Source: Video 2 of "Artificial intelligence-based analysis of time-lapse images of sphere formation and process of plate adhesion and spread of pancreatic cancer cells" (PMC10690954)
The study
The authors compare human pancreatic ductal adenocarcinoma cell lines, five classed as epithelial and three as mesenchymal, in three-dimensional culture and after transfer to ordinary culture plates. They measure areas in time-lapse images with deep-learning software.

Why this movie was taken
It belongs to the low-attachment culture series. About 3,000 cells in growth medium (RPMI-1640 with 10% serum) are seeded in a round-bottom well of a 96-well low-attachment plate and filmed from above. The text cites Movies 1 and 2 for the epithelial lines (PK-8, PK-45P, PK-59, PK-1, T3M-4); which line this is, is not stated. No drug treatment is described. It is a single panel of greyscale transmitted light, with no fluorescent marker, taken with a 10x objective. Images were taken every 15 min for about 60 h; the printed clock, read as hours:minutes, runs from 0:00 to 60:45. No scale bar is visible in the first and last frames.

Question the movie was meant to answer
How do the arrangement of the cells, the area they occupy and the appearance of their outer edge change, if at all, over this time?

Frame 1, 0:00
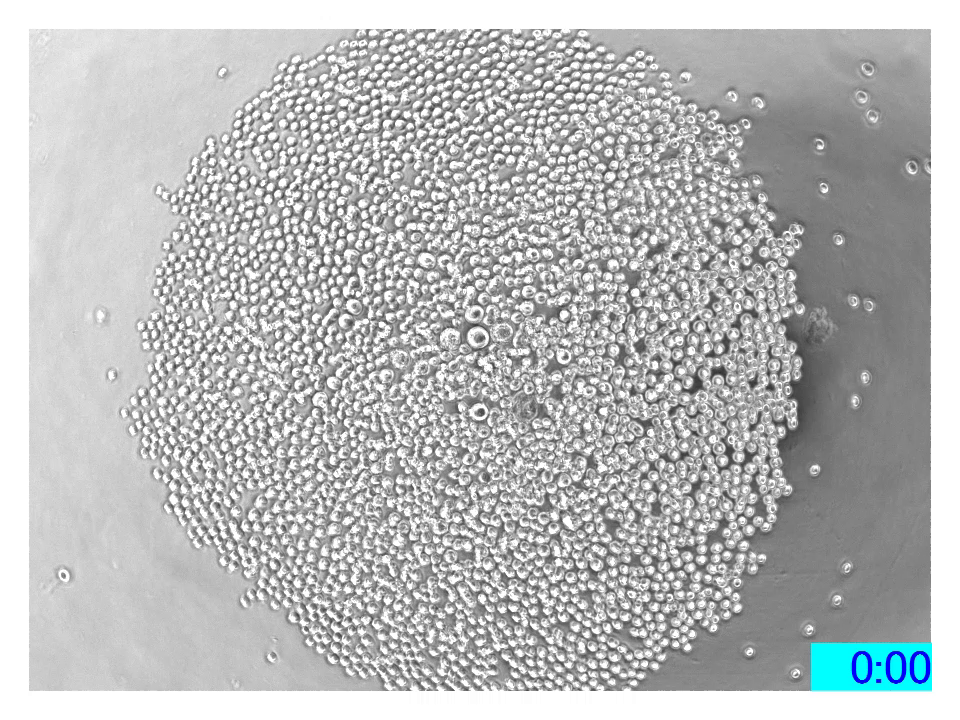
These pancreatic cancer cells have just lost their anchorage and so far behave as separate bodies. On an ordinary dish, integrins would grip adsorbed matrix and let the cells spread. The low-attachment surface largely denies them that grip, leaving cortical tension to keep them round and making neighbouring cells their main adhesive partners. In other epithelial cells, E-cadherin first links chance neighbours through catenins to actin; junctions then strengthen and actomyosin contraction pulls the aggregate tighter, often over hours to a day or more. The movie tests how far this line goes along that path: whether its cells stay loose or cohere, shrink their shared footprint and smooth their border, while division could add area and death could shed cells.

At 0:00 the cells have collected at the bottom of the well, probably by gravity rather than by adhesion, as a broad disc that runs past the field at two sides. Nearly every cell keeps its own bright, round outline, with gaps between many neighbours. They look more crowded and overlapping toward the middle, where the well is deepest. The edge is a ragged row of individual cells, with a few stragglers beyond it, so no continuous tissue boundary exists yet. Touching cells may already be forming contacts, but transmitted light cannot show junctions. The few much larger round bodies near the centre could be swollen or dying cells, or bubbles.

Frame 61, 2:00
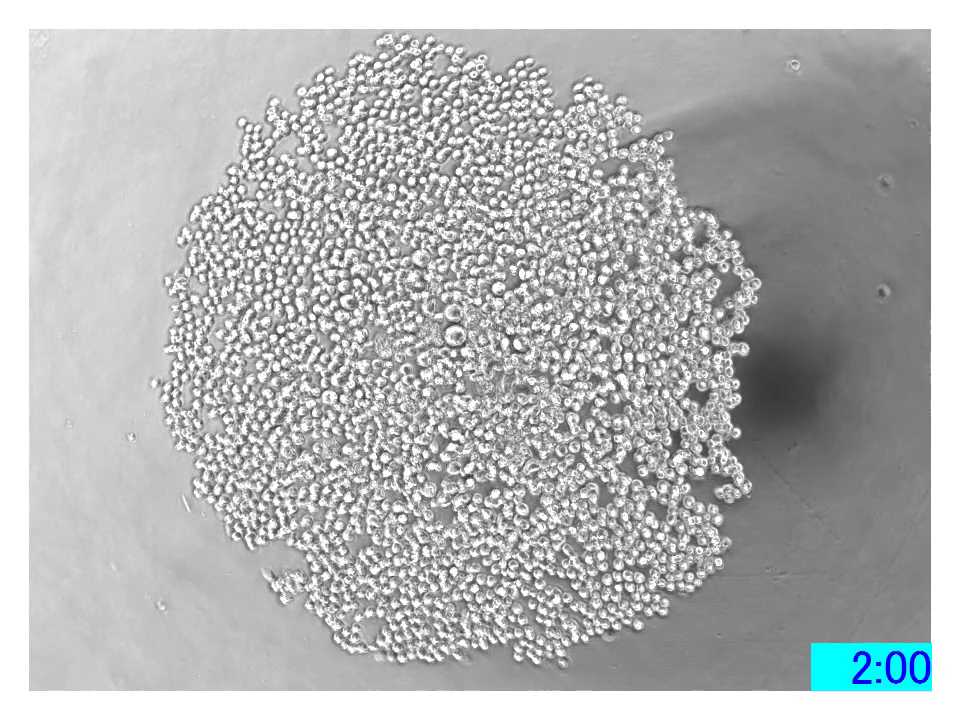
The cells are beginning to hold on to one another while the whole sheet draws inward. Opposite borders have both retreated, so this is not simple drift: the disc is roughly a tenth narrower, and its full outline now fits in the field. Most stragglers disappeared from the surround within the first hour, probably by sliding down the curved well into the crowd. Gravity can explain that and some of the early packing.

It explains less well the new texture at the rim, where loosely spaced cells have gathered into short chains and clumps around open gaps. One loop of cells at the sparser edge survives from about 1:00 to 2:00, whereas loose spheres should roll in and fill such a hole. That favours early cell–cell adhesion, plausibly cadherin-based, with cortical pulling beginning to open clefts between clumps. Individual cells are still round and distinct, and the border is more notched than before, so cohesion remains local: there is no compacted, smooth-edged tissue yet.

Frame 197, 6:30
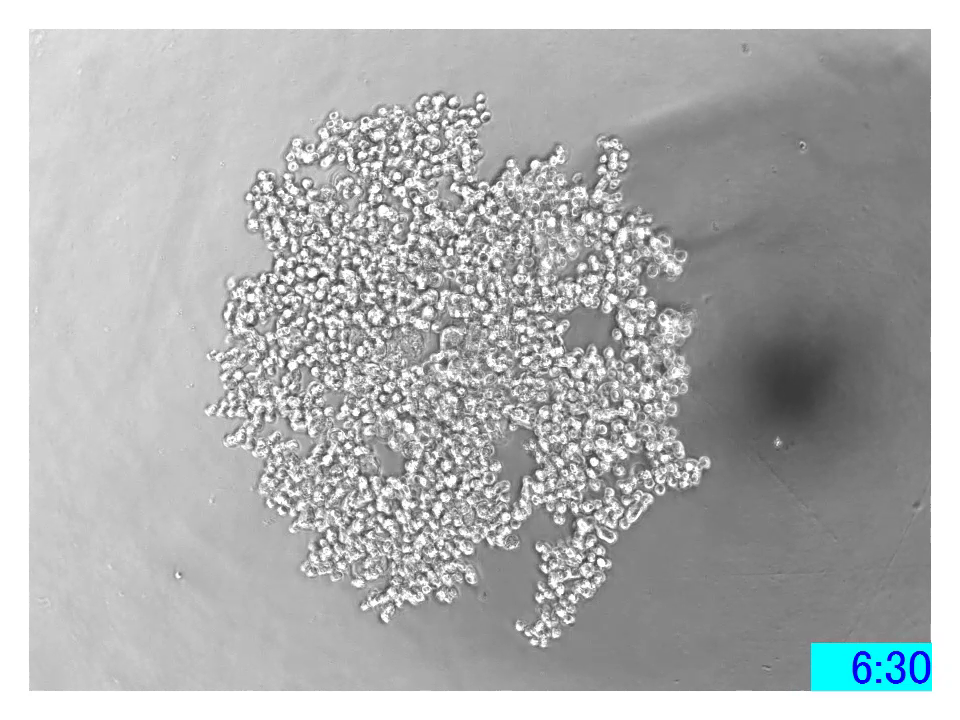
The cells now pull on each other as a connected but still weakly joined network. Over these 4.5 hours the aggregate steadily drew in to roughly two-thirds of its earlier footprint. Few cells lie free outside it, so the lost area reflects closer packing and probably stacking rather than shedding.

The contraction is uneven. Notches cut into the rim from about 2:45–3:00, some later becoming shallower, and by 5:30 sizeable gaps had opened inside the sheet. From then to 6:30 the gaps trade places rather than simply spread: one near the upper right fills in while two others, near the right rim and lower down, widen, so the total open area stays about the same. Gravity should roll loose cells into such gaps, so this strengthens the case for adhesion under tension: clumps probably contract through cortical actomyosin faster than the links between them can hold, and the sheet parts at its weakest places while slack is taken up elsewhere. One lobe at the lower rim now hangs on by a narrow bridge, where several outlines look elongated, either stretched cells or tightly joined pairs.

Most cells remain individually visible and the border is more ragged than before, so cohesion has outpaced smoothing, and true compaction has not begun.

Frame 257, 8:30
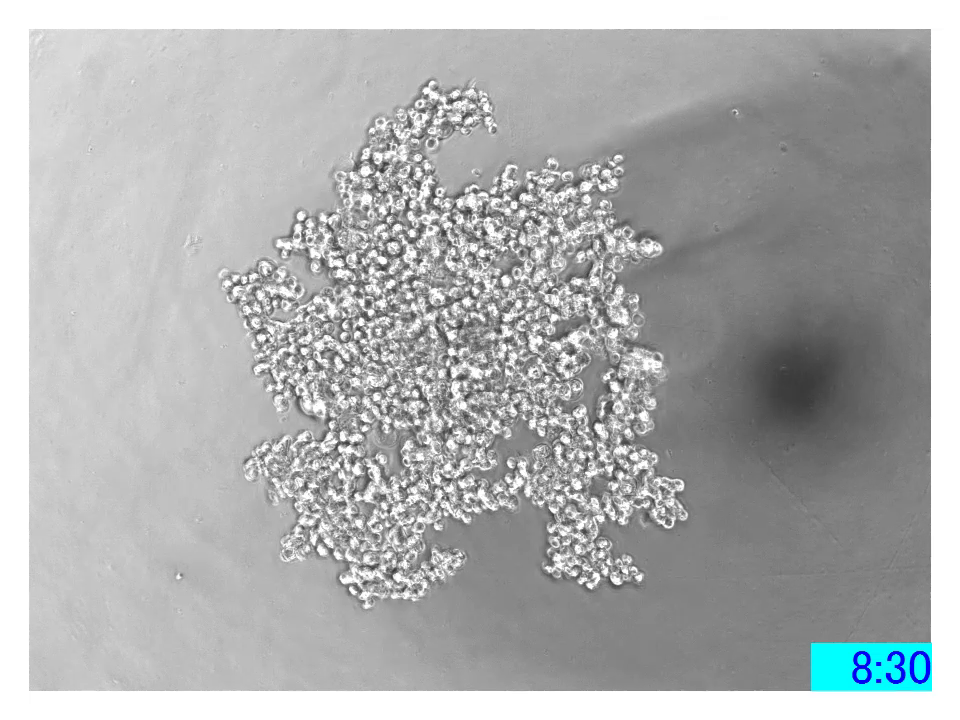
The aggregate is now gathering into thick arms and lobes around a denser core, as cell clumps pull on one another and rearrange. Its footprint shrinks by about a sixth over these two hours, with almost no cells left free, so the cells are still packing and probably piling up.

The lower lobe that hung by a narrow bridge did not break off. It shortened toward the main mass and its attachment broadened, as expected if adhesion holds while actomyosin tension reels the clump in. Elsewhere the cell sheet parts: the upper lobe thins into a hooked arm between 7:45 and 8:00, and a cleft cuts into the left flank by 8:30.

The gap near the right rim narrowed by 7:00, reopened by 7:30 and is now a slit, so the gaps keep opening and closing rather than tearing further. Contacts probably slip and re-form, although medium movement could also shift loosely joined lobes. Most cells remain round and distinct, and the rim is more branched, so compaction has still not smoothed it.

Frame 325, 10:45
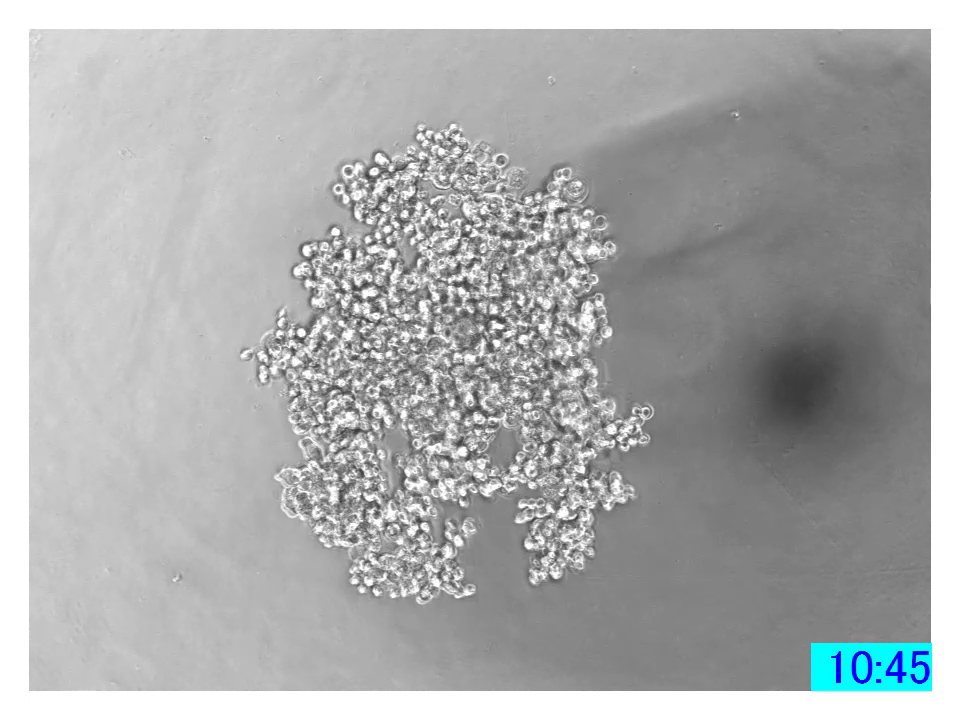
The aggregate is now folding its own arms back in, so cohesion is winning over tearing. The hooked upper arm stayed extended until 9:30, then collapsed onto the main mass by 10:00 and now forms a broad cap. A jump that fast after a slow build-up suggests that tension was stored until a contact gave way or the arm touched the body and stuck, although a slide down the curved well could help.

The slit along the right flank closed by 9:15, and cells there look blurred and overlapped, consistent with stacking into a second layer. The left cleft has also largely closed. The parting I described earlier was thus mostly reversible, not progressive fragmentation.

The outline has narrowed by about an eighth and has fewer long projections, with few cells left outside, so packing still explains the lost area. Two lower lobes and internal gaps persist, and cells remain round and distinct: the tissue is consolidating, but has not yet compacted.

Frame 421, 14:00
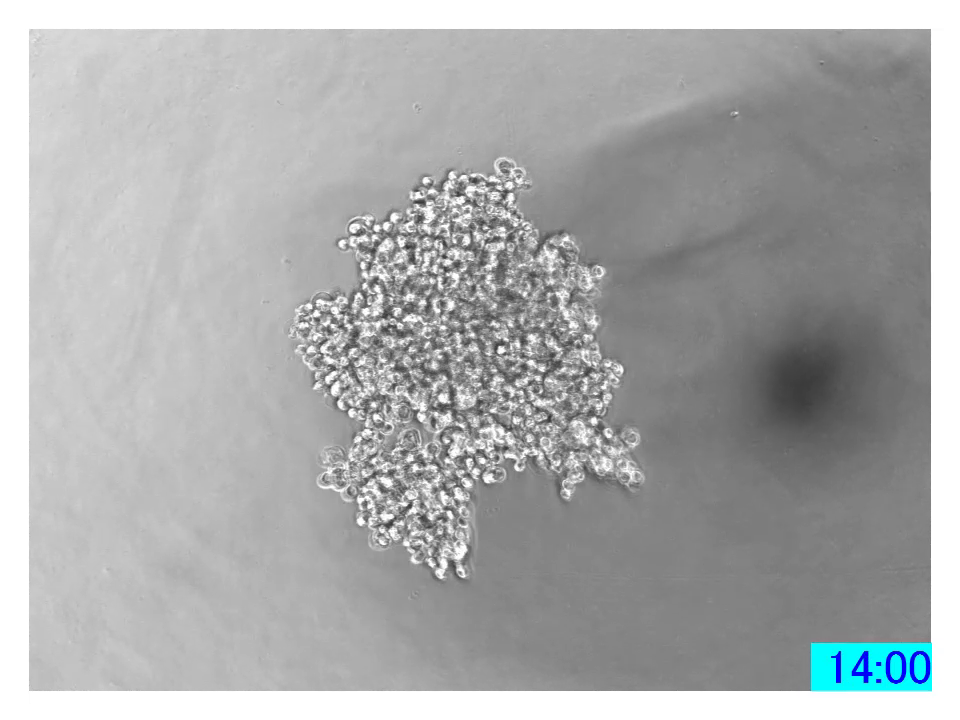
The aggregate is becoming a thicker, more continuous mass as its cells close internal gaps and draw in one of the two lower lobes. Its footprint falls by about three tenths with almost no cells left outside, while cell outlines in the core and right flank blur and overlap. That fits cells stacking into several layers, although some blur is simply cells leaving the focal plane.

Closure is still not one-way. The upper cap partly split from the body at 11:15 and rejoined by 11:45; the lower gaps narrowed, reopened around 12:15, then largely closed by 13:30. The right lower lobe shortened to a stub while the left one persists, with a notch now narrowing its neck. Contacts probably yield and re-form under cortical tension, and as layers build each cell gains neighbours, so tears should become harder to sustain; gravity in the curved well may assist.

Rim cells remain round and distinct, so the border has shortened without smoothing.

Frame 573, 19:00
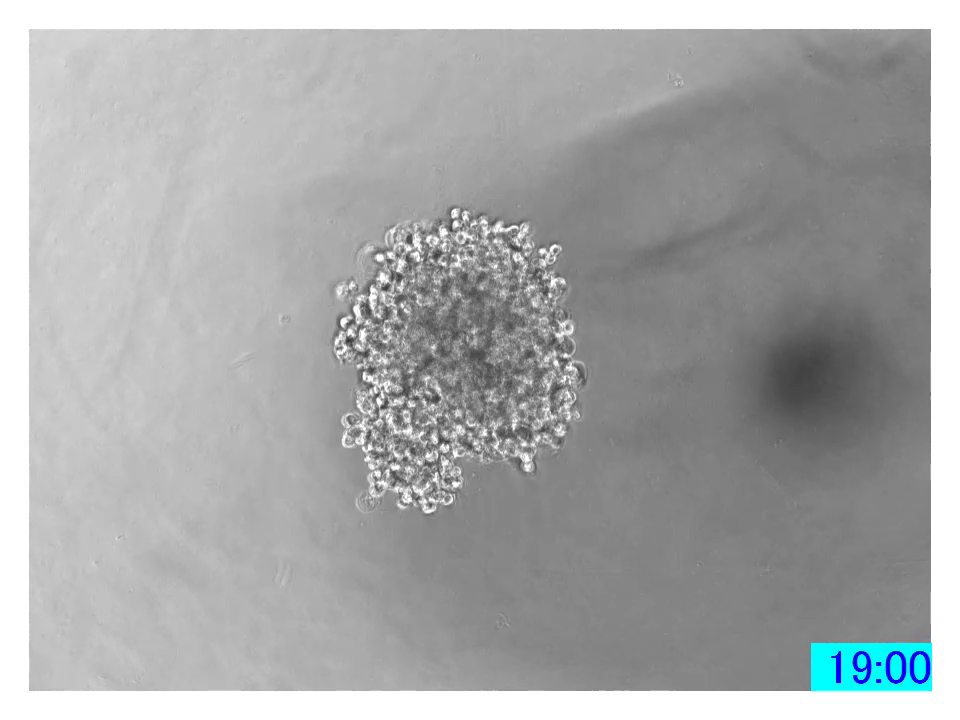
The cells have crossed from a spread, layered sheet to a thick, rounded mass: true compaction has probably begun in the centre. The footprint falls by more than a third in five hours, again with few cells left outside. The core darkens gradually from about 14:30–15:00, and its cell outlines fade steadily, most clearly after 16:00. More layers scatter more light, and closer contacts erase the bright gaps between cells; transmitted light cannot separate these causes. A dying core could also look dark, but darkening in step with shrinkage favours thickening.

The right lower stub merged into the flank by 16:30, and the upper cap rounded off. The left lobe hooked at its tip around 15:45–16:45, then shortened to a broad stump, so adhesion and probably actomyosin tension are reducing exposed surface, as in a cohesive tissue. The overall contour is rounding, yet rim cells remain beaded and distinct, with a few swollen, pale bodies among them, perhaps blebbing or dying cells. Compaction therefore appears to lead from the core, with the edge lagging.

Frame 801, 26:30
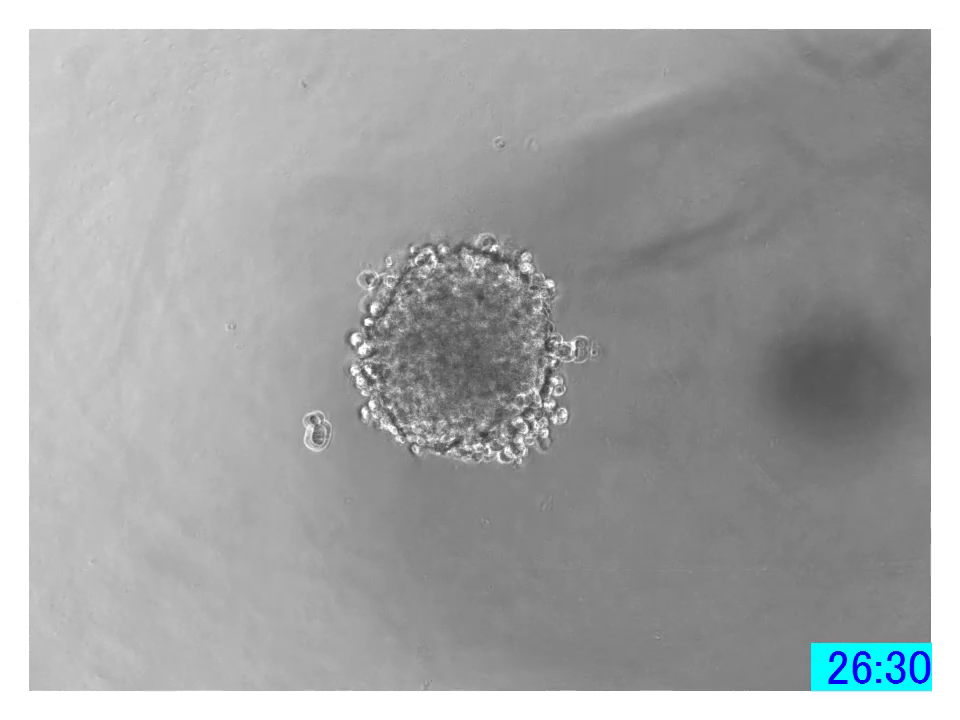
The aggregate has become a compact spheroid, and its smooth border is forming beneath the loose outer cells. The last lobe was drawn in by about 21:30, and the footprint then shrank more slowly, ending roughly a quarter smaller. From 20:15 a sharp dark contour appears on the right flank, and by 24:00–26:30 it encircles most of the core, whose cells can hardly be told apart. Tightly joined surface cells under actomyosin tension would produce such an edge, though refraction at a steep, curved surface adds to the contrast.

The edge is therefore not simply lagging, as I put it earlier. Round cells outside the contour thin to a patchy layer, probably because some join the core, while the rest may adhere weakly, be dividing or be dying. A short chain of swollen, pale cells projects from the right flank.

A small cell cluster, first seen far outside at 22:30, approaches the spheroid, so it is arriving, probably sliding down the well, rather than being shed.

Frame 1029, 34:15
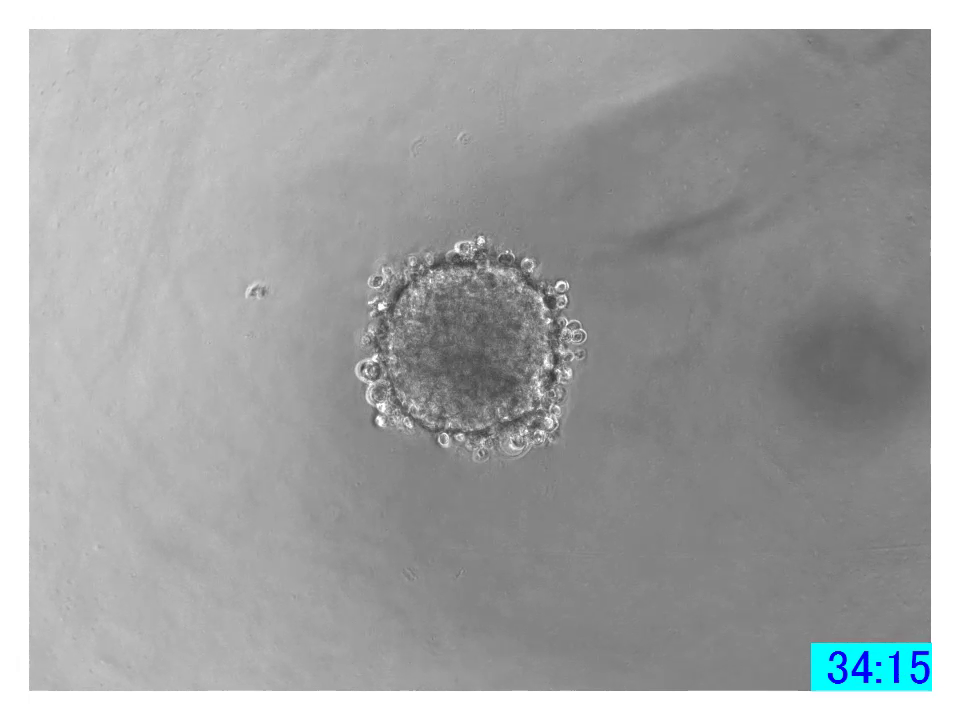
The spheroid is sorting into two compartments: a cohesive core that is still tightening, and a fringe of cells it does not absorb. The core's dark contour rounds up from a slightly elongated shape and encloses roughly a tenth less area, most of it lost by about 31:00. The contour also closes along the lower side. Junctions and cortical actomyosin probably now work as a continuous surface under tension, and the slowing suggests that resistance from packed cells is starting to balance it.

The whole footprint falls by about as much as the core, so the fringe keeps its own area: round cells remain outside the contour, and some look larger, paler and blistered. I suggested the fringe thins as cells join the core; its persistence now favours exclusion of weakly adhesive or dying cells, though division could add some.

The arriving cluster reaches the left flank by about 29:15–30:15. A large oval body stands clear of that flank at 31:00–32:00, and similar bodies sit against it afterwards, so attachment there is probably weak. A second, smaller body follows from about 27:15, then stops well short of the spheroid by 30:15 and stays there, so sliding down the well does not collect everything. The right-hand chain folds back against the flank by 27:15, yet its swollen cells stay outside.

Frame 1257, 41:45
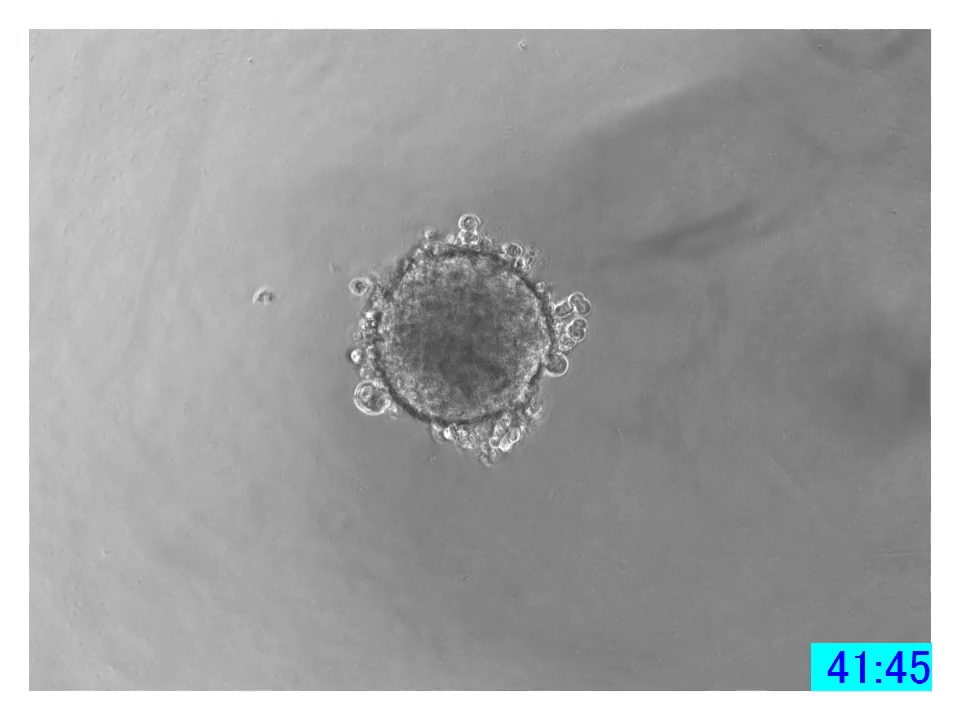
The spheroid's core has reached a near-balance: its outline holds its area to within a few percent for more than seven hours while staying nearly circular and becoming more continuous. Inward pull by surface junctions and cortical actomyosin is probably now matched by resistance from packed cells. Slow division offsetting further tightening would look the same.

Turnover is now clearest in the fringe. Small round cells thin out, leaving stretches of nearly bare contour, while those remaining gather into clusters on the upper right and lower flanks. Few appear free nearby, so some have probably joined the core, broken up or moved out of view. Several remaining cells look swollen, with pale, thin-walled outlines, as in blebbing or dying cells. From about 38:00 the lower left carries a large body enclosing a smaller one: overlap, swelling or one cell inside another could explain it.

Between about 36:45 and 39:45 the fringe bodies and the texture of the core shift together by about 15° anticlockwise, so the whole spheroid turned, as an unanchored tissue can. By 41:45 it has swung back about as far, which fits passive rocking in moving medium better than sustained surface motility.

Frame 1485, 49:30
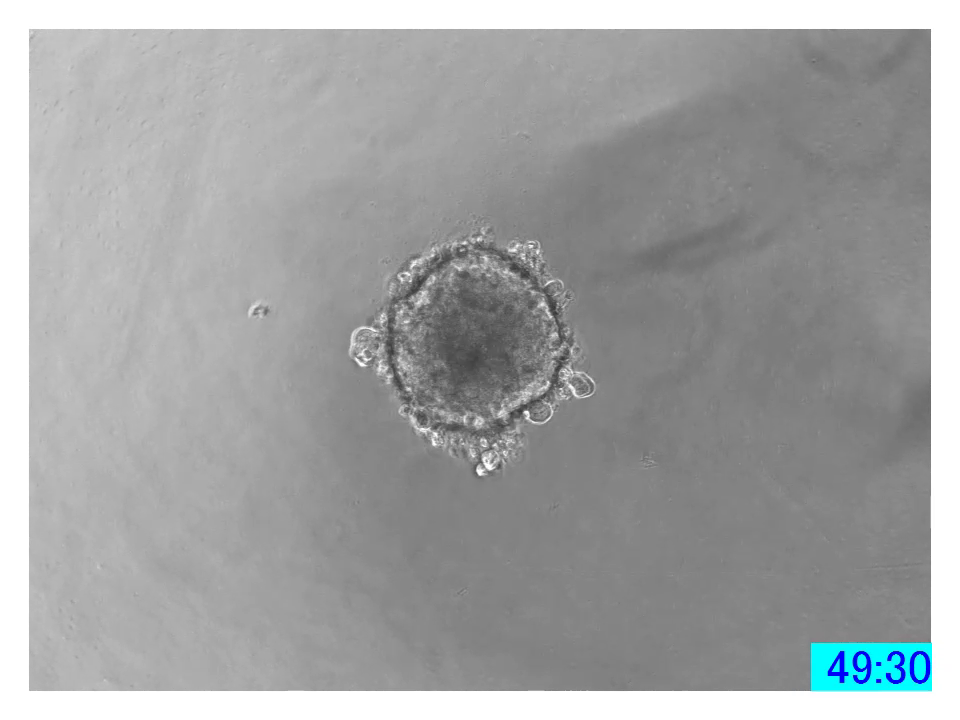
The spheroid now behaves as one cohesive, unanchored body: its core holds roughly constant area while the whole tissue turns. Between about 43:15 and 49:30 the large left body, the cells at the top and the bodies on the right flank all shift about 30° clockwise and largely keep their order, and the texture of the core turns with them. The spheroid therefore rotates as a unit, rather than its surface cells crawling separately. The turn comes in steps with small swings back, as expected from passive rocking in moving medium, though coordinated motility at the surface remains possible.

The core has stopped rounding, and parts of its contour look slightly angular, so local tension or packing probably varies along the edge. From about 45:00 to 47:30 its centre darkens again relative to its outer zone. With area steady, a flat core growing taller could do this unseen; central cell stress or a focus shift could too.

The fringe keeps deteriorating. Of two round cells at the top, the inner one turns granular by 42:30–43:15 and the outer one is lost into the same granular clump by 44:00. Fine particles appear beyond the upper left rim around 47:00–48:15, suggesting fragmentation. The large left body still encloses smaller ones, making chance overlap less likely.

